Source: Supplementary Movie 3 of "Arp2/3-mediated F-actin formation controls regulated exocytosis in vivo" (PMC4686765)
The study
The authors film regulated secretion in salivary glands dissected from third-instar Drosophila larvae and kept alive in culture. They ask how the actin cytoskeleton behaves at individual secretory granules and what it does in secretion.

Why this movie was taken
It is part of the basic description of secretion in glands with no drug or RNAi treatment. Green is Sgs3-GFP, a fluorescent mucin-type cargo protein packed into large secretory granules (about 3-8 µm across); cargo already released into the gland lumen is also green. Red is Lifeact-Ruby, which labels F-actin, including the cortical actin along the apical membrane facing the lumen. Single panel, merged colours, confocal time-lapse of an actively secreting gland. The frames carry no structure labels. The printed clock runs from 00:00:00 to 00:29:45, read as h:min:s, so about 10 s per frame over 180 frames. Scale bar 5 µm.

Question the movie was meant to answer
How are F-actin and cargo distributed at individual granules during secretion, and do their signals change over time, where and in what order?

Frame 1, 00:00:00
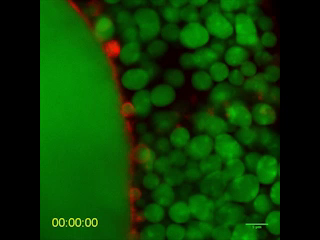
Each secretory cell of the larval salivary gland stores the mucin-type glue protein Sgs3 in giant granules and releases it across its apical membrane into a shared lumen. In regulated exocytosis generally, a granule docks, fuses and opens a pore to the lumen. Granules this large may not empty or fold into the apical surface unaided, so actin could help by squeezing, stabilising or retrieving the granule membrane. The movie asks when and where F-actin appears relative to cargo loss.

The gland is already secreting: Sgs3-GFP fills the lumen, while the cytoplasm remains packed with cargo-filled granules, many about 4-6 µm across. Lifeact-Ruby marks a thin actin cortex along the apical membrane. Most granules deeper in the cell have no actin shell, only scattered puncta near a few. At the apical membrane, however, several rounded profiles carry actin: a larger one still holds cargo, smaller ones have an actin rim around dimmer cargo, and one compact body is intensely Lifeact-positive with little cargo visible. These are probably fused granules at different stages, with actin assembling on them before they finish emptying and shrinking. One frame cannot establish that order, and sectioning off-centre could also make a granule look small or dim.

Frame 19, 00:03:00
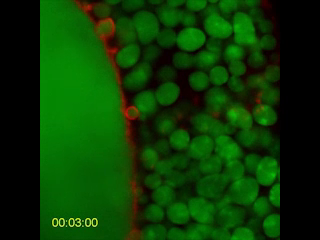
Granules at the apical membrane are gaining and losing actin on different schedules, while those deeper in the cytoplasm stay cargo-filled and uncoated. Near the top of the apical border, a cargo-holding granule with little actin for the first two and a half minutes acquires a bright Lifeact rim by 3:00. Its Sgs3 had already fallen by about a third, but much remains, so actin assembles before emptying is complete, if this is the same granule in the same focal plane.

Just below it, the compact actin-rich body shrinks and fades to a small apical remnant, supporting its reading as a late stage whose actin disassembles after collapse. The small coated granule further along strengthens its rim until about 1:15 and then weakens it, while its roughly 3 µm diameter and its Sgs3 hardly change, so a coat does not ensure rapid collapse. Lower still, a coated profile about 4 µm across loses its rim by 2:00 without shrinking, through disassembly or by leaving the plane.

The uncoated granule touching the small coated one brightens nearly twofold within 15 s at 0:30, at constant size, then dims over minutes and is still uncoated at 3:00. So sudden a rise argues against slow focal drift. Glue-granule GFP is quenched by acid [PMC9813115], so a pH rise is the likely cause, probably through a narrow pore to the lumen or through the coated neighbour.

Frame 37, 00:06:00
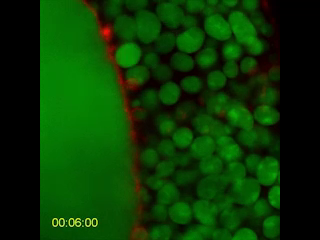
Two granules at the apical membrane now between them give the order of events: cargo brightens, actin assembles, the granule shrinks, and actin clears. The upper granule, newly coated at 3:00 and already bright when filming began, contracts into a compact, intensely Lifeact-positive body with little Sgs3 left by 4:00, then fades to a punctum by 6:00. Actin is therefore densest as the granule collapses and outlasts most of the cargo, as expected if it helps squeeze out mucin, though shrinkage alone would also concentrate a coat.

Further down, above the small coated granule, another granule brightens by about a fifth and rounds by 3:30, dims by 4:30 without a clear coat, and carries actin by 5:00. That coated profile then shrinks to a fading patch beside an intact granule. Fusion probably comes first, raising luminal pH and hydrating the cargo, with actin recruited about 75 s later. The granule above it has just rounded and brightened at 6:00, still uncoated.

The granule that flashed at 0:30 keeps fading and never gains a coat in this plane, so brightening does not always lead to coating; it may instead be sinking out of focus. The small coated granule loses its rim without clearly shrinking, and its Sgs3 falls only after 5:00; actin disassembly or focal drift could explain this.

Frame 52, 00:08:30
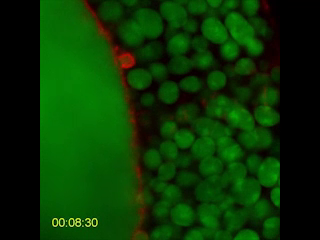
The fused granule near the top of the apical border now goes through most of the secretory cycle in one focal plane, the clearest case yet that actin follows cargo brightening. After brightening by about 40% at 6:00, it swells from roughly 4.9 to 6 µm across by 6:15 while its Sgs3 dims back to its starting level, and it is still large and uncoated at 6:45. Rapid swelling and rounding is the usual sign of fusion in this gland [PMC10501449]. An increase of about a fifth in diameter is enough for dilution of hydrating mucin to explain the early dimming, without squeezing.

Between 6:45 and 7:15, F-actin assembles around its cytoplasmic face, leaving the apical side open, where cargo looks continuous with the lumen. The granule shrinks only after coating: slightly by 7:30, then markedly by 8:00, reaching a compact actin-rich body with residual cargo at 8:30. Inward squeezing toward the open neck would fit, perhaps with myosin II, which is not labelled here but joins such shells shortly after actin in a companion movie of this study.

The older actin remnant above fades into the cortex, and the fading patch below clears, while the intact granule beside it stays full and uncoated.

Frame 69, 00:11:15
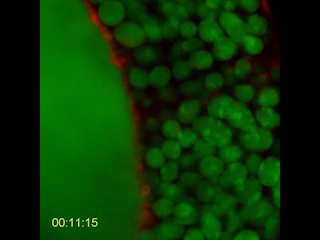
The granule tracked since 6:00 finishes its collapse and now disassembles its actin. Its Lifeact ring with residual Sgs3 closes into a smaller body by 9:00 and a compact spot by 9:30, then flattens and fades into a ragged cortical remnant by 11:15. Actin thus stays for minutes after most cargo is gone. Whether the crumpled membrane merges with the apical surface is not shown here; other work in this gland finds that it is held apart from it [PMC10501449].

Just above it, a large granule gains a diffuse Lifeact patch at 9:30 that nearly fades by 11:15 without the granule shrinking; the patch probably belongs to a coated granule or membrane just outside the focal plane.

Activity also begins at the lower end of the apical border. A small actin ring, about 2 µm across, appears by 10:30 and persists, either a small fused granule or the edge of a larger one, and a blurred wedge of actin builds up just below it. At the lowest visible end, a granule's Sgs3 jumps by about half at 10:15-10:30, then falls back by 11:15 without a coat, probably a fresh fusion.

Deeper granules fade or enlarge without actin, most likely by moving through focus, and bleaching slowly dims all cargo, so gradual Sgs3 loss alone does not prove secretion.

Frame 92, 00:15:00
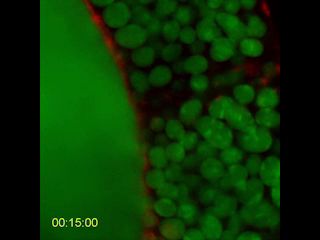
The secretory cell's activity shifts toward the lower end of the apical border, where a granule acquires a shell. This is where Sgs3 flared at 10:15-10:30; by 12:00, nearly two minutes later, Lifeact outlines a rim there. The outline fills in to a bright disc by 13:15 while its Sgs3 falls to less than half the flare's peak, then the disc narrows and mostly fades by 15:00. A large, full granule remains in the same spot. The likeliest reading is that the fused granule was coated and collapsed partly out of plane, beside or over an intact neighbour; a coat that disassembled without expelling all its cargo is possible too.

Next to it at the apical membrane, the blurred actin wedge resolves from 13:15 into a small actin-rimmed profile with dim cargo, probably a fused granule late in emptying. The small ring noted earlier fades, so it too was transient. An adjacent granule sharpens along one edge from 13:15, but its Sgs3 stays within about 10%, so this is more likely focus than fusion.

Between 14:30 and 14:45 a full, uncoated granule abruptly occupies a dark gap in mid lower border, by arriving in the plane or by fusing and swelling into it. Higher up, the old actin remnant clears into the cortex by 15:00, while neighbouring granules remain uncoated and unshrunken.

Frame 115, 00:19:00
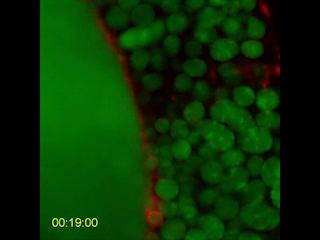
The cell completes a fast secretory event midway down the lower apical border, again assembling actin before the granule collapses. The full granule that appeared at 14:45 has a faint rim by 15:30 and a thin, almost complete Lifeact shell by 15:45, while still near full size. It contracts to a small, actin-rich body with residual Sgs3 by 16:30 and is only a cortical patch by 17:00. Shell to collapse thus takes about a minute, as expected if the shell is contractile. If its sudden appearance was fusion, coating followed by 45 s to a minute.

Farther up, two abutting granules look like one elongated body from 17:00, and Sgs3 over both brightens abruptly between 18:45 and 19:00, without a coat. The apical one has probably fused with the plasma membrane. The rise in the deeper half could mean a shared interior, as in compound fusion, or simply that the fused granule extends over or under its neighbour; one plane cannot tell.

The small coated profile lower down strengthens its rim from 17:30 to 18:45 without clearly shrinking, which weakens my late-stage reading, unless a second granule has entered focus. The large granule beside it loses its remaining diffuse Lifeact yet stays full, as expected if that actin belonged to a collapsing granule outside the plane.

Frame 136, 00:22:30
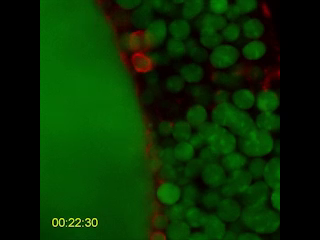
Three neighbouring granules in the upper apical border now enter the secretory sequence within about 75 s of one another, and the two best seen recruit actin well after their cargo brightens. The lower of these two doubles its Sgs3 between 19:45 and 20:00, then swells by about a quarter and dims by 20:30, probably as fusion raises its pH and the mucin hydrates. It is still almost uncoated at 21:15, has a complete Lifeact shell by 21:45, and is smaller and irregular, with a thicker shell, by 22:30, as expected if actin contracts around it.

The elongated body's apical half, bright at 19:00, swells by 19:15, gains a shell by 20:45-21:00 and contracts to a patchy remnant. The deeper half re-emerges as a full, uncoated granule, so the two probably overlapped rather than undergoing compound fusion. Just above, a third granule brightens by about 60% at 20:15, then dims and has lost most of its Sgs3 by 22:30, as diffuse Lifeact begins to gather there.

Near the lower border, a granule brightens in one step by 19:15 without swelling, and stays bright, round and uncoated for more than three minutes. Its pore may have opened only narrowly, letting pH equilibrate but not water and mucin mix, so brightening alone does not guarantee prompt actin recruitment.

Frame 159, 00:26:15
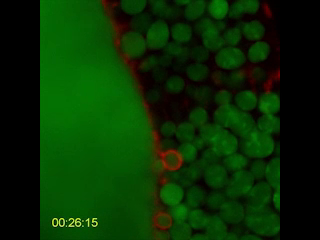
The cell disassembles some actin shells while assembling another lower down, and the new shell shows that coating and collapse need not be tightly timed. The lower granule of the upper pair contracts to a compact Lifeact-positive body by 24:15, then fades into the cortex by 26:15. The third granule above it, already almost empty, becomes an irregular actin-rich block that peaks near 23:30 and shrinks toward the cortex by 25:00.

Between them, as the coated partner's actin thins to streaks, an uncoated profile about 4 µm across is uncovered. At 25:30 it brightens, rounds and widens to about 5.5 µm within 15 s, then stays that size, uncoated. A jump in both size and cargo signal is what fusion does here, so this granule has probably just fused rather than drifted into view.

Midway along the lower apical border, a faint profile at 23:45 carries a complete Lifeact shell by 24:15. Its Sgs3 is already dim, consistent with earlier dilution, but no brightening was visible in this plane. The shell strengthens, yet the granule shrinks only about 10% over two minutes, so F-actin alone may not set the rate; contractility or resistance at the pore could limit it.

The small coated profile below also regains a sharp rim. The bright uncoated granule remains unchanged seven minutes after brightening, with no swelling. A granule just below it brightens sharply by 26:00, possibly through fusion.

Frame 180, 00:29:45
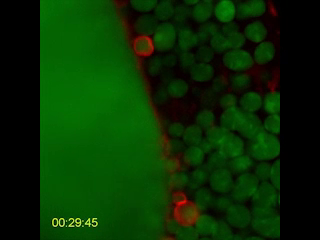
The cell sends several granules through secretion at once, and actin again arrives after cargo dims and before collapse. The granule that had stayed bright and uncoated since 19:15 is still bright at 27:30; by 27:45 it loses about a third of its Sgs3 signal and widens slightly. It gains actin on its cytoplasmic face by 28:30, about 45 s later, and shrinks to a small coated body by 29:45. Swelling with dimming therefore predicts coating better than brightening does. Probably a narrow pore widened only around 27:30; alternatively an early pore resealed and the granule fused again, since such kiss-and-run events occur in untreated glands [PMC10501449].

The granule just below dims by 27:00 and carries a shell by 27:30, about a minute and a half after its own brightening. The shell strengthens while its size falls only slightly, so coating again does not ensure prompt collapse. Actin looks strongest where the two touch, probably because their shells lie side by side.

The slow mid-border granule finally shrinks by 27:30, then loses about half its actin by 28:30. Near the top, the granule that rounded and brightened at 25:30 gains a complete shell between 28:45 and 29:15, more than three minutes later, and is clearly smaller by 29:45, while deeper granules remain uncoated. Actin assembly is thus local to individual apical granules, consistent with fusion triggering it, directly or after a delay.

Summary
Larval salivary gland cells store Sgs3 in giant granules and release it into the lumen one apical granule at a time. Granules that fuse in the imaged plane typically brighten within 15 s, probably because pH rises, then swell by about a fifth and dim as the cargo hydrates. F-actin assembles around them only afterwards. They then shrink into compact, actin-rich bodies whose actin fades into the cortex, while deeper granules stay cargo-filled and largely uncoated.

The clearest cycle runs from brightening at 6:00, through coating at 6:45-7:15 and collapse at 8:00-9:30, to a cortical remnant at 11:15. Another granule goes from shell to collapse at 15:45-17:00, and three upper neighbours follow from 19:00 to 26:15. Timing varies: one granule stays bright and uncoated from 19:15 to 27:30, and a mid-border granule coated at 24:15 shrinks clearly only by 27:30. At 29:45 three clear shells are visible. Probably fusion triggers local actin assembly, and contraction then helps expel the viscous mucin.

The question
The movie answers the descriptive question fairly clearly. F-actin lines the apical cortex and forms shells around individual apical granules, while most deeper granules hold Sgs3 without a shell. In the best-tracked granules the order is cargo brightening, swelling with dimming, actin assembly, shrinkage, then actin loss (6:00-11:15; 19:00-26:15). Actin therefore arrives after some Sgs3 signal has fallen but while cargo remains, most often 60-105 s after brightening.

It answers only partly what actin does: shrinkage after coating fits squeezing, but nothing in this movie perturbs actin. In the study's latrunculin A movie, unemptied granules persist and merge for over an hour, which supports a need for actin. Fusion is inferred here, not marked. A single plane makes some brightening, dimming and diffuse actin ambiguous, and bleaching nearly halves the Sgs3 signal of deep granules over the movie, so only abrupt or local changes are secure.

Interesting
First, the interval from brightening to coating ranges from about a minute to more than nine, and one granule that flashed at 0:30 was never coated in the plane. The two slowest or uncoated cases brightened without swelling; the 19:15 granule was coated 45 s after it finally dimmed and widened. This could mean that a narrow or resealing pore lets pH equilibrate first, and actin is recruited only when it widens, although one granule swollen at 25:30 still waited over three minutes. I am moderately sure of the delay, less of its cause. The study's own luminal dextran and PI(4,5)P2 movies place pore opening and membrane mixing before actin; applying such a dye to granules that stay bright would test this.

Second, coated granules collapse at different speeds, from about a minute to three or more. Myosin II, which follows actin onto granules in a companion movie, or pore resistance might set the rate. The variation is fairly secure, although focus contributes. Imaging myosin in 3D, with and without Rho-kinase inhibition, would test this.

Third, the apical membrane moves about 5-9 µm toward the deeper granules between 0:00 and 29:45, while those granules shift only about 1.5 µm, mostly parallel to it. The cell is probably thinning as it loses granules and the lumen fills, as in the study's low-magnification movie of lumen expansion, but tilt is possible, so confidence is moderate. Whole-gland volume imaging with a membrane marker, comparing secreting and blocked glands, would decide.

